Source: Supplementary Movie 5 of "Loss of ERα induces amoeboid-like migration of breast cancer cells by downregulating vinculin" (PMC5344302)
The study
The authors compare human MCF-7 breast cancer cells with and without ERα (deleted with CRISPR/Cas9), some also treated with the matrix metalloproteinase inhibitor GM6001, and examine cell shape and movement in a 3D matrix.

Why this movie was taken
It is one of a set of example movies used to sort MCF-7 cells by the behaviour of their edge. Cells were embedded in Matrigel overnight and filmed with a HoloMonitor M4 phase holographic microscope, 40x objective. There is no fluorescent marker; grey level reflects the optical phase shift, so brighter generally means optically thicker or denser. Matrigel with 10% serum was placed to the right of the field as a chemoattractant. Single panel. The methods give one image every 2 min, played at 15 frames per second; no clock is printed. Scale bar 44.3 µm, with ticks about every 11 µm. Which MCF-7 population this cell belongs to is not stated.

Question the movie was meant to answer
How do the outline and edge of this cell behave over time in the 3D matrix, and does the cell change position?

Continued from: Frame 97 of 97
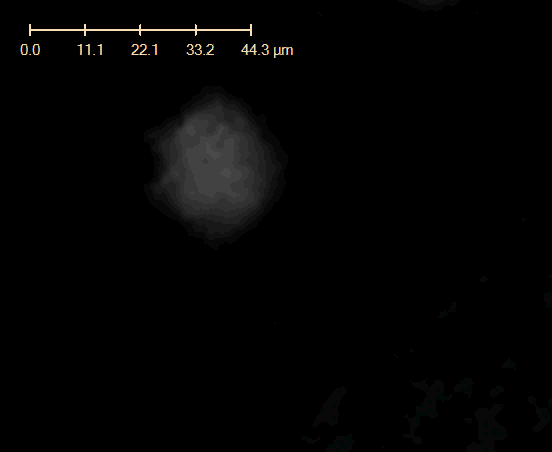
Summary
An MCF-7 cell shapes its edge by balancing cortical contraction, internal pressure, actin assembly and grip on the gel; this film shows only the resulting shape and optical thickness. From 0 to about 52 min the compact, nearly round cell made short, thin bulges at changing sites, most gone within one or two samples, as expected of blebs. By 64 min a broad, ragged sheet had spread from one side as the dense body passed optical signal into it, and by 70 min the cell was a wedge, probably with actin support. Within 4 min the rear had drawn up into that front. From 80 to 140 min lobes and bleb-like knobs alternated round the edge. The body moved back and forth: about 10 µm toward the field-edge object by 86 min and back by about 116 min, toward it again by 146 min, back by 154 min, toward serum by 162 min, about 12 µm toward the object by 184 min, and away from serum by 186 min. At 192 min the cell was flatter than at the start and still without a lasting front.

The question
The movie answers partly. Edge behaviour is clear: the outline is unstable and mixed, with bleb-like bulges (frames 2–27), a transient sheet (32–36) and short-lived lobes beside knobs (39–97). The study's companion movies define blebs as under about 2 µm and stable-blebs as one invariant balloon; this cell's 3–8 µm, relocating protrusions fit neither. Its brief sheet looks like their unstable-lamellipodium example, and the whole fits their remaining named class, unstable pseudopod, best; that is an inference. Whether each protrusion is a bleb or actin-driven is also inferred, because neither cortex nor actin is labelled.

The cell does change position locally, moving 7–12 µm toward and away from the neighbouring cluster while the cluster's visible tip moves far less in that direction. From first to last frame the body lies about 9 µm nearer serum and 12 µm sideways, but the gain toward serum had been about 22 µm by frame 86 and was then more than half lost. Along the serum axis the cluster's tip itself slides about 30 µm, so drift there cannot be judged. Chemotaxis and the effect of ERα are not answered.

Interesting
The cell flattens in one step rather than gradually: between about 58 and 70 min its projected area rises by roughly a third, its mean diameter goes from about 22 to 26 µm and its centre dims, then both hold. Summed optical signal falls by only 7–12%, which favours spreading at nearly constant mass over leakage. I am fairly confident, though grey level is uncalibrated; raw phase, z-stacks and a viability dye would decide.

Bulges sometimes reappear beside the last one (frames 20–27). In other cells contraction of re-forming cortex can drive a consecutive bleb (PMC9337749), but at frames 48–50 the same site swells twice, which suggests locally weak cortex instead. Confidence is low. Imaging membrane and LifeAct every 1–2 s, with a ROCK inhibitor or blebbistatin, would test it.

Several steps pair a stationary front with an advancing rear (frames 36–38, 76–78, 81–82 and 88–90). The cell may contract into space a protrusion has opened, with direction limited by weak polarity memory; zebrafish progenitors likewise alternate runs with actin-rich protrusions and reorienting tumbles with blebs (PMC5010735). Confidence is moderate for the pairing, low for the mechanism. Labelled nucleus and myosin, gel-embedded beads for drift and traction, and integrin blocking would test it.

